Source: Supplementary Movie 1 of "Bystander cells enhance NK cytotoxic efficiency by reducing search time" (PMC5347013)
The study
The authors mix primary human natural killer (NK) cells with target cells (K562) and non-target bystander cells, and test whether and how the bystanders affect NK cell migration and killing.

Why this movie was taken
It is part of the description of NK cell migration in 2D with bystanders present. Targets (K562) are loaded with calcein-AM (green); bystanders (P815, a mastocytoma line) with calcein red-orange-AM (red). NK cells are unlabelled and seen only in the transmitted-light image, which is overlaid with both colours. No drug or antibody treatment is mentioned. Single panel, 37°C. A blue line drawn on the frames appears to be the track of one followed cell; the caption does not explain it. The caption says one image every 20 s for 1 h; the printed clock (hh:mm:ss) runs from 00:00:00 to 00:47:41 over 151 frames, about 19 s apart. Scale bar 30 µm.

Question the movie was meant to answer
How does an NK cell move through a field of bystander and target cells, and how does it behave towards each cell type?

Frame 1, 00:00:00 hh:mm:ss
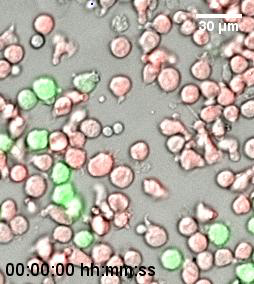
Human NK cells search by crawling: actin pushes a leading edge forward while myosin contracts the rear. On meeting another cell, an NK cell weighs activating against inhibitory signals. K562 leukaemia cells display almost no MHC class I, so inhibition is weak, and NK cells normally form a synapse and release perforin and granzymes. P815 are mouse mastocytoma cells that human NK cells largely ignore unless antibody bridges the two. Living cells trap calcein and lose it when their membrane is breached, so the dyes report both identity and integrity. The experiment asks whether harmless neighbours merely obstruct the search or alter it.

At the start, P815 greatly outnumber K562, so most of an NK cell's encounters should be with bystanders. Most cells of both types retain dye and are therefore intact; many P815 are round, others elongated or irregular. One K562 is dimmer, with a granular interior and ragged edge, perhaps already damaged, and a dye-free granular body nearby is probably a dead cell. Small dye-free round cells, about 7–9 µm across, are probably NK cells; some already touch bystanders. Slender pale cells among the bystanders may be crawling NK cells, but a still frame cannot show movement. The followed cell appears to start at the upper edge.

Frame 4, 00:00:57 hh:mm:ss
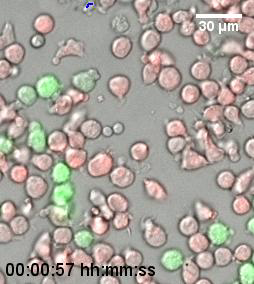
The followed cell is already crawling: its track covers roughly 4–5 µm in the first minute and bends partway, so it turns as it goes. That is within the usual range for NK cells on a surface, probably driven by the actin–myosin cycle described earlier. It has not reached a K562.

Elsewhere a small, ragged, dye-free cell comes off the edge of a P815 cluster and by 0:57 lies against a weakly labelled K562 beside a bright one. It was not there at the start and is about the size of an NK cell, so this may be a second searcher meeting a target.

The bystanders are not passive obstacles. An irregular, dye-loaded P815 spreads into a broad, lobed fan, so shape change alone cannot identify NK cells, and some of the slender pale cells I suggested might be NK cells could be P815.

One K562 pushes out a rounded lobe within about 20 s. That speed suggests a bleb, in which pressure lifts membrane off the cortex. The lobe holds calcein, so the membrane is intact, and no clear NK contact explains it. The dyes dim across the whole field in one step, which is probably display scaling rather than leakage.

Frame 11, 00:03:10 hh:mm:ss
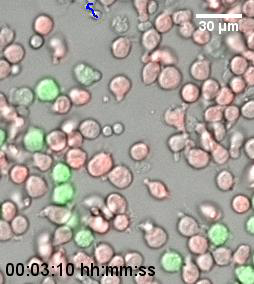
The followed NK cell switches from lingering to running. It turns almost on the spot until about 1:54, then covers roughly 7 µm in the next 76 s on a fairly straight path into open space, still without touching a K562. Lymphocytes commonly alternate this way, probably as a stable actin front forms and polarity holds.

A different K562, the weakly labelled one beside a bright neighbour, begins to die. The small dye-free cell that reached it by 0:57 stays pressed against its edge, and from about 2:30 the K562 turns granular, loses calcein and starts to raise a pale bleb, while its neighbour stays bright. Contact about 90 s before the leak is what an NK hit would look like. The small cell carries no NK marker, though, and the target was already dimmer than its neighbour, so spontaneous death remains possible.

The lobed K562 changes outline within tens of seconds, then rounds up with its dye retained, which supports reversible blebbing. Another K562, out of focus, slides out from a P815 and back against it, so their mixed signal was overlap, not dye transfer. The fan-shaped P815 retracts and narrows, so the bystanders form a shifting landscape for the NK cells.

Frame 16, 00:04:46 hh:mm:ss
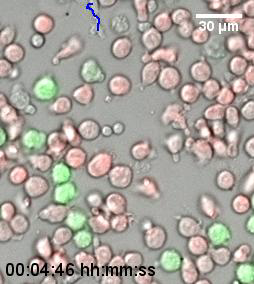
The followed NK cell keeps running, which suggests its polarity is stable. It covers about 9 µm in 96 s (roughly 6 µm/min), first along its previous heading, then bending near 3:48. It ends flattened and ragged-edged, consistent with a spread actin-rich front. It passes the granular, probably dead cell several micrometres away without diverting or touching a K562.

The leaking K562 loses nearly all its remaining calcein by about 4:27 and throws out rounded blebs from about 3:30. The small cell at its edge appears to slide along the underside and stands out as a separate round body on the other flank by 4:08–4:27, so it looks like a cell rather than a bleb. Calcein loss with blebbing in an attached target is how NK kills have been scored in microwell movies [PMC3945532], so this is probably a kill, although the attacker's identity is inferred from size, movement and lack of dye.

Another K562, by the P815 cluster, goes from round to lobed by 3:48 but keeps dye, as in reversible blebbing. P815 cells remodel actively: the fan-shaped one narrows to a tail and then spreads its opposite edge again, so bystander contacts may push back as well as obstruct.

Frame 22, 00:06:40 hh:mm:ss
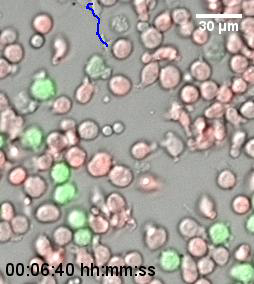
The followed NK cell keeps searching but slows as it nears its first bystander. It covers about 12 µm at an average near 6 µm/min, with a brief pause around 5:24, then much shorter steps after 6:02. Its track ends within a few micrometres of a round P815, so its thin front may already be touching it. Slowing could mean the NK cell is probing that surface, or simply a normal lull; the P815 keeps its dye. By contrast, two small dye-free round cells by another P815 barely move, so if they are NK cells, not all are crawling.

The leaking K562 has flattened into a dye-free remnant. By 6:02 its bright neighbour carries a pale cap without calcein, unlike the dye-filled bleb seen earlier. The cap could be an NK cell, but the K562 remains intact. A dim K562 shifts about 3 µm and bulges, while a nearby P815 stretches toward it.

Elsewhere, P815 pull into a tighter cluster around 5:43 and one frees itself, so gaps between bystanders open and close within minutes.

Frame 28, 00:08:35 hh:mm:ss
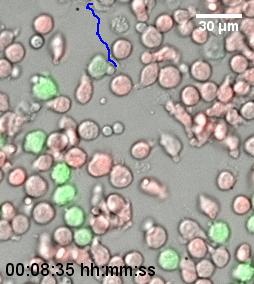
The followed NK cell slides past its first bystander instead of stopping, so the earlier slowing was not an arrest. From 6:40 to 7:37 it advances about 3 µm per frame along the flank of the round P815, which stays intact. Without a strong activating signal, an NK cell would be expected to keep its polarity and move on.

It then reaches the edge of the dim, lobed K562, its first likely target encounter. There it turns sharply between 7:37 and 7:56 and heads into the gap between the K562 and another P815, with steps nearer 2 µm. It may be probing the target, or cells may simply be steering it; no stable synapse is evident. The K562 becomes smoother and rounder but keeps its weak dye, so no hit shows. The pale lobe beside it predates this arrival.

Elsewhere, the probable killer of the leaking K562 lets go: by 7:18 it has pulled free of the collapsed, dye-free remnant as an elongated body and lies near the next, bright K562. Detaching from a dead target is what would free an NK cell to search again. The two small cells by another P815 still barely move, and the bright K562 with the pale cap remains intact.

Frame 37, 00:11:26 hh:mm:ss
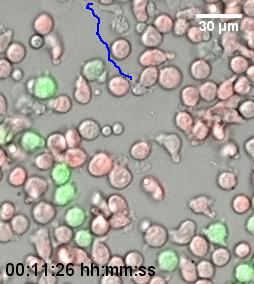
The followed NK cell leaves its first K562 instead of settling into a stable synapse. It threads between that K562 and a P815, then along the P815's flank toward a gap beside an elongated bystander. It covers about 13 µm at roughly 4.5 µm/min, slowest around 9:32–10:10 and faster again after 10:48. Gliding contact with the bystander could slow it without stopping it, probably because activating signals stay too weak to collapse its polarity. The K562 shifts slightly away but keeps its weak dye and its dye-free lobe, so the encounter produces no visible hit.

The pale cap on the bright K562 moves about 5 µm around its host's flank. This favours a motile NK cell over a bleb, yet after more than five minutes the K562 still holds calcein. Contact alone is therefore not rapid lysis; the NK cell may still be scanning.

A K562 by the left P815 cluster repeatedly spreads and rounds, and another in the lower cluster becomes angular; both retain dye, so these shape changes do not indicate death.

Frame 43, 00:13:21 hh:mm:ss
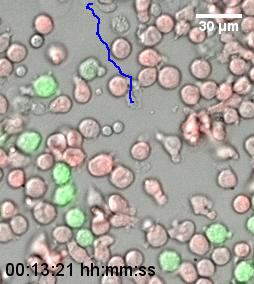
The followed NK cell squeezes between two P815 and then bursts into open space, after meeting what is probably another NK cell in the gap. A small dye-free cell has rounded up at the far end of the gap, and until about 12:05 the followed track gains only 1–1.5 µm per frame as it turns in alongside. From 12:24 to 13:02 it runs about 5 µm per frame and emerges as a flat front, while the other cell stays behind between the P815. The delay could come from the narrow passage, from the oncoming cell, or both, and the surge may be the release. The two unlabelled cells come so close that the track could have exchanged them, so continuity here is likely rather than certain. Both P815 keep their dye, so they steer without holding.

The pale cell on the bright K562 goes from a rounded cap to a ragged, flatter form that extends away from its host. The K562 stays intact after more than seven minutes of contact, so this encounter looks nonlethal so far. The dim K562's dye-free lobe now looks like a distinct small round cell, possibly NK.

In the right-hand cluster, P815 contract into a compact clump, while two small dye-free cells remain stationary.

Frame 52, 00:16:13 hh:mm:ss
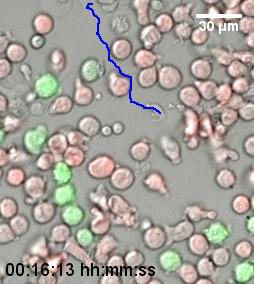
The followed NK cell turns and crosses open space, which suggests it can redirect itself without a cell to push against. From about 13:21 it swings roughly 70° and covers about 20 µm at an average near 7 µm/min, fairly steadily apart from a short lull around 14:30. That is close to its pace along the flank of its first bystander, so it needs no neighbour to keep moving. Its flat, ragged outline fits a broad actin-rich front.

The small dye-free cell it met in the gap goes the other way: by about 14:20 it curves onto the opposite side of the same P815 and keeps gliding over or along that cell. Two probable NK cells thus follow this bystander's surface without stopping on it.

A small dye-free round cell near the bright K562 changes from round to tapered by 16:13 and shifts about 3 µm. This is probably an NK cell polarising, so round cells may be paused searchers; the two by another P815 still stay put. The small cell on the dim K562 flattens against it, perhaps spreading to probe, but the target keeps its weak dye. The K562 beside the left P815 cluster bulges with its dye retained, so I see no lysis.

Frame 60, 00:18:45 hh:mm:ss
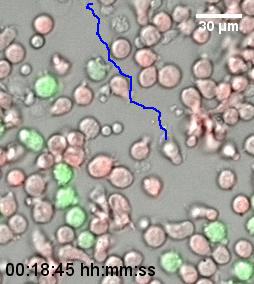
The followed NK cell redirects again in open space and then runs to another bystander. It barely advances in the first 19 s, swings through a large angle toward a weakly labelled, elongated P815, then covers about 18 µm at roughly 7–8 µm/min, stretching along its path as it goes. The brief stall followed by fast travel suggests its actin front is rebuilt in a new direction before polarity holds. The turn comes before it reaches the right-hand P815 cluster, so contact with those cells is unlikely to have forced it. From about 17:48 its steps shorten from 3 to 2 µm per frame as it meets the elongated P815, which does not visibly react.

The probable NK cell it met in the gap finishes travelling round that P815 and leaves by about 18:26 as a lengthened body, having stayed with the bystander without arresting on it. The P815 keeps its dye.

The small tapered cell near the bright K562 rounds up again, so its polarisation was transient. The dim K562 shifts about 3 µm and looks more ragged but keeps its weak dye. No lysis is visible, and the paired small cells stay put.

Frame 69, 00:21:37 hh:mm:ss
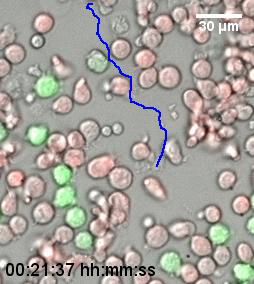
The followed NK cell slips past the elongated, weakly labelled P815 rather than stopping there. After 18:45 it nearly stalls for about 19 s, then runs along that bystander's flank, turning back toward the gap beside a round P815. It covers about 18 µm at roughly 6 µm/min, with one short pause around 20:21–20:40. Contact therefore again seems to guide it, probably because neither surface sends a strong stop signal. Both P815 stay intact. Another P815 ahead stretches into a spindle by 21:37, apparently before the NK cell arrives, so this is probably its own remodelling.

The small dye-free cell that had rounded up near the bright K562 moves about 6 µm to its edge and becomes ragged. This strengthens the idea that round cells can be paused NK cells. The K562 keeps its calcein. The dim K562 moves about 5 µm and remains weakly labelled, while the K562 by the left cluster becomes angular and then rounder, still dye-filled. No lysis is visible, and the paired small cells still do not move.

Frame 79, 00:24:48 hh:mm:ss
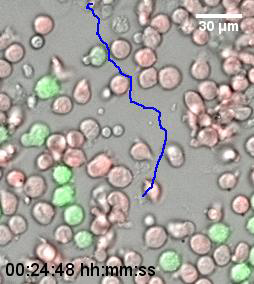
The followed NK cell meets the spindle-shaped P815 and travels across its position rather than stopping. It approaches at only about 4–5 µm/min until 23:50, then speeds up, covering roughly 8–9 µm between 24:10 and 24:48 as its flat front appears on the far side. The surge may mean its front has found a new foothold and its rear is pulling free. I cannot tell whether it crawls over, under or tightly around the P815. That bystander began to shorten and pivot by about 22:15, while the track was still several micrometres away, consistent with its own remodelling, and it keeps its dye.

The dim K562's weakly labelled body contracts while a small dye-free round body juts from its opposite edge from about 23:12. This could be a bleb or an NK cell, and loss of integrity is unproven. The small cell by the bright K562 backs off about 4 µm, leaving it intact. The K562 by the left cluster pushes out a large dye-filled lobe, so its membrane appears intact.

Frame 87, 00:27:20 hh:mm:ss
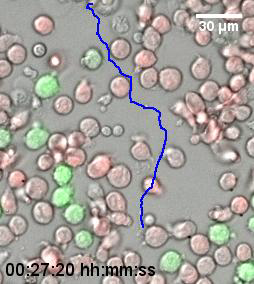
The followed NK cell leaves the shortened P815 and heads back into a run, so this bystander did not trap it either. It covers about 20 µm at an average near 8 µm/min, but unevenly: steps are only about 1.5–2 µm per frame from 25:07 to 26:04, then lengthen to nearly 5 µm in the last 19 s. The slow stretch begins as it comes off the P815 and swings to a new heading, consistent with its actin front re-establishing before polarity holds. Its fastest step brings it alongside a small dye-free round cell and the next round P815, so proximity alone does not stop it. Both P815 keep their dye.

The K562 by the left cluster draws its large lobe back in by about 26:04 and rounds up still dye-filled, supporting reversible deformation. The dim K562 re-expands with a dye-free body at its edge and keeps its weak calcein. A small dye-free round cell leaves a P815's flank and becomes irregular, another probable NK cell polarising, while the paired ones remain still.

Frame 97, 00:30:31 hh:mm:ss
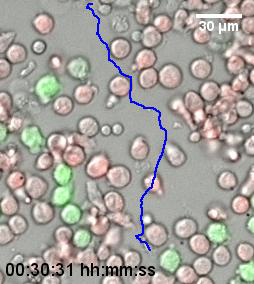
The followed NK cell reverses direction, then rounds the bystander's flank toward a bright K562. It travels about 20 µm, but first slows to 4–5 µm in the minute to 28:18, steps away from the round P815 by 28:56, and turns back sharply by 29:34. Probably one actin front failed and a competing front took over. It then speeds up to roughly 9–10 µm/min in the last 38 s, with the P815 intact. The new heading could simply follow the P815's curve, so attraction to the target is unproven; contact with the K562 is not yet clear.

A small dye-free cell moves several micrometres to the other bright K562 and tucks against or under its edge, probably an NK cell scanning it. The dye-free body on the dim K562 swings from one flank toward another while its host shifts about 8 µm; it is either crawling or carried round as the K562 rotates. The K562 by the left cluster keeps deforming. All three retain dye, so no lysis shows, and the paired small cells stay still.

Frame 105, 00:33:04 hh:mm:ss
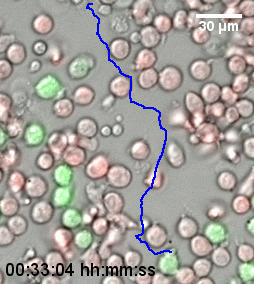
The followed NK cell reaches the bright K562, its clearest target encounter so far. After rounding the P815, it turns by about 31:47 and runs along the K562's near edge, between target and bystander. It covers about 15 µm at roughly 6 µm/min, with its shortest steps near 1.5 µm per frame, including the last one. It has not stopped, so this fits gliding or early probing better than a mature synapse, and the P815 may be helping to channel it. The K562 shifts about 2 µm away, and its calcein keeps pace with that of another bright K562 nearby, so no hit shows.

Near the other bright K562, a slender dye-free cell rounds up after 32:07, probably another NK cell losing polarity. The pale cell on that K562 now appears on a different flank, consistent with continued scanning. The K562 by the left cluster becomes round by about 32:45, still dye-filled, so its long deformation was reversible. The paired small cells stay still.

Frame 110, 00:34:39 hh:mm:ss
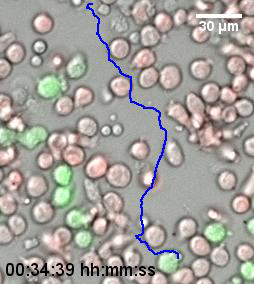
The followed NK cell stays on the bright K562 and starts to curl around it, a longer and slower contact than its earlier target encounter. Until about 34:01 its track gains only 1–1.5 µm per frame along the target's edge, then it turns to follow the K562's curve into the gap beside the next P815, with its longest step, nearly 3 µm, last. It covers about 8 µm at roughly 5 µm/min. Weak activating signals may be slowing it without collapsing its polarity, though gliding through a narrow gap could look the same. The K562 keeps its shape and calcein, so no hit shows.

The K562 by the left cluster spreads again from about 33:42 and reaches its labelled neighbour, so its rounding was only a pause. A lower K562 develops a dye-filled bulge toward a pale body by 33:23; membrane integrity seems preserved, though overlap may contribute. Nearby, a lobed dye-free cell lengthens into a slender form, possibly an NK cell polarising. The paired small cells stay still.

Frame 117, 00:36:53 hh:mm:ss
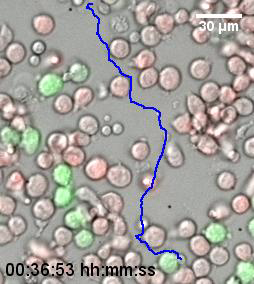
The followed NK cell finally almost stops on the bright K562, its strongest sign of arrest at a target so far. Its track barely lengthens until about 36:15, then gains roughly 2 µm, against about 8 µm in the preceding 95 s. Target signals may now be overriding the drive to crawl, as in early synapse formation, but it also sits wedged beside a P815, so confinement could contribute. The K562 keeps its shape and calcein, so no lethal hit shows.

The pale cell on the other bright K562 spans to the dim K562 by 36:15 and then sits between them. It is probably an NK cell touching two targets in turn, and both remain labelled.

Bystanders seem less arresting elsewhere: the lobed dye-free cell polarises and crawls about 13 µm past one P815 to the underside of another, trailing a tail, which supports its being an NK cell. A slender dye-free cell extends its blunt front to a K562 doublet. The K562 by the left cluster retracts from its neighbour, still dye-filled.

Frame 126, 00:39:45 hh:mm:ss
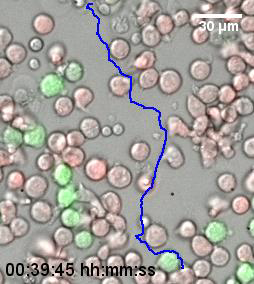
The followed NK cell now makes a genuine stop at the bright K562. The near-halt I reported was only a pause: the cell advances about 6 µm along the target's flank by 37:50, then its track stays fixed for almost two minutes, longer than any stop at a bystander. A sustained halt is what activating signals and early synapse formation would produce, although the adjoining P815 may also pin it. The K562 keeps its calcein, so no lethal hit shows; engagement can precede lysis by minutes.

The slender dye-free cell closes on the K562 doublet by about 38:09, blunts against one member, then flattens into a thin, pointed fringe. This resembles actin-driven spreading on a target, if it is an NK cell. The tailed probable NK cell instead keeps crawling around its P815, reaching the side facing the K562. These contrasting responses fit bystanders guiding migration and targets favouring arrest.

The lower K562 loses its bulge, rounds up and joins the doublet, still labelled. The paired small cells stay put.

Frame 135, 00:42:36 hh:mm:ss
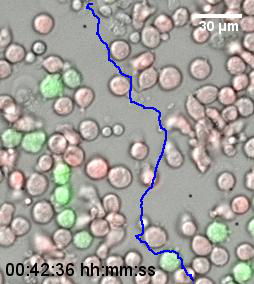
The followed NK cell leaves the bright K562 without visibly killing it, so the stop I called genuine was a temporary arrest, not a committed lethal synapse. It stays put until 40:04, then covers about 11 µm by 41:39, squeezing between P815. Activating signals were probably too weak or brief to hold it, allowing its actin front to re-form. It pauses there for well under a minute, and by 42:36 its track has already begun to double back. The K562 keeps its shape and calcein.

The tailed, probable NK cell does what a searching killer should: it leaves its P815, touches two K562 at about 40:04 and wedges between them by 40:42. A bystander's surface has thus carried it to targets. Both keep their calcein, so no hit shows yet.

The slender dye-free cell disengages instead: by 40:42 its spread front has pulled off the K562, and by 41:20 it has retracted into a blunt, lobed form. If it is an NK cell, this was a probe that ended without lysis. P815 in the right cluster spread and elongate, and the paired small cells remain still.

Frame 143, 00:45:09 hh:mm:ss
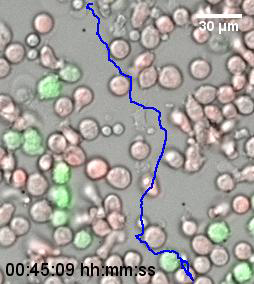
The followed NK cell turns back and revisits the bright K562. It retraces its path between the P815 and covers about 10 µm by 44:11, roughly 6 µm/min, to regain the target's flank, where it then hovers. Probably its polarity collapsed and an actin front re-formed at the old rear. Crowding by P815 could have forced this, or the K562 could have drawn it back; one reversal cannot separate them. Its pause among the bystanders was much shorter than its two-minute halt at this target, which fits targets holding it more firmly. The K562 keeps its calcein, so this second encounter shows no hit yet.

The tailed, probable NK cell stays tucked between its P815 and the K562 column until at least about 43:14. The column's calcein does not fall, so contact of more than three minutes has not yet been lethal.

In the right cluster, a pear-shaped P815 retracts its tapered end and rounds, while a neighbour shortens and ruffles, so the bystander gaps keep changing. The K562 by the left cluster elongates, still labelled, and the paired small cells stay still.

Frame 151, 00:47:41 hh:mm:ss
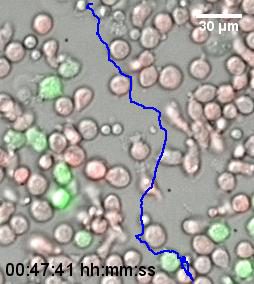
The followed NK cell switches from travelling to local probing at the bright K562. Its track folds into a dense tangle a few micrometres across between target and P815, with little net progress, in contrast to its long runs through open space. This fits repeated actin protrusion and retraction while target signals hold it, and makes attraction back to the K562 more plausible, although the flanking P815 may still confine it. The K562 keeps its calcein to the end, so the track shows search and re-engagement without a visible kill.

In the K562 column, the lowest member rises out of focus and shifts toward a P815 from about 46:25, then disappears as a separate body by 47:22 while the middle one becomes much brighter. It probably climbed over its neighbour: calcein summed over the column drops by only about 6%, so this is overlap rather than lysis.

Right-hand P815 stretch into spindles, so the gaps keep changing, while the paired small cells remain still.

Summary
NK cells search by crawling, and signals from each contacted cell are thought to decide whether they move on, pause or build a killing synapse. The followed cell averaged about 6 µm/min over the first 42 minutes, alternating stalls with runs, probably as actin fronts collapsed and re-formed. It slid past a P815 and brushed a dim K562 (about 6:40–11:26), squeezed between P815 past a probable second NK cell (12:05–13:02), then ran through open space and along further bystanders. After reversing near 29:00, it reached a bright K562 by about 31:47, slowed, and halted from about 37:50 to 40:04. It moved off among P815 by 41:39, turned back within a minute, and was at the target's flank again by 44:11, where it probed locally. That target kept its calcein, so no kill was visible. Elsewhere one K562 probably was killed: a small dye-free cell lay against it from 0:57, its calcein fell from about 2:30 to background by 4:27 as it blebbed, and the small cell detached by 7:18.

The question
Partly answered. The NK cell glides along P815 flanks and leaves them intact (8:35, 21:37, 27:20). It is not slowed overall: away from K562 its speed is about 6–7 µm/min both within a few micrometres of P815 and in open space. At the bright target it falls to about 3 µm/min, with a two-minute halt and a return (31:47–47:41), although it passed the dim K562 without settling. Other probable NK cells agree in part: one travels round a whole P815 without stopping (about 14:20–18:26), and another goes from a P815 to wedge between two K562 (36:53–40:42). Bystanders thus act as surfaces to follow and targets tend to hold, but an adjoining P815 may also have confined the followed cell. With one tracked cell and no bystander-free control, the movie cannot show whether bystanders change migration or killing efficiency.

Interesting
Long contact often spares the target. The bright K562 loses no calcein relative to another bright K562 (about 0.85 at the start, 0.84 at the end), and a second bright K562 keeps its dye through prolonged contact with small dye-free cells. Many of these NK cells may simply not kill: in microwells about 75% of resting human NK cells were non-cytotoxic to K562 [PMC4820656]. I am confident that no leak shows, less so of the reason. Imaging degranulation, calcium and propidium iodide for longer would separate non-killers from slow killers.

The early death is the best candidate kill, but the attacker has no marker, the K562 was already dim, and the small cell itself later looks granular and pale. It could be an NK cell that dies afterwards or a fragment. CD56 labelling and perforin inhibition would test this.

Two small dye-free round cells stay put to within about a micrometre throughout, while other small round cells polarise and crawl. They could be resting NK cells, most of which spend nearly all their time arrested in microwells [PMC3945532], or dead cells. Their immobility is clear, their identity is not. CD56 with a viability dye, followed by a cytokine challenge, would distinguish these.

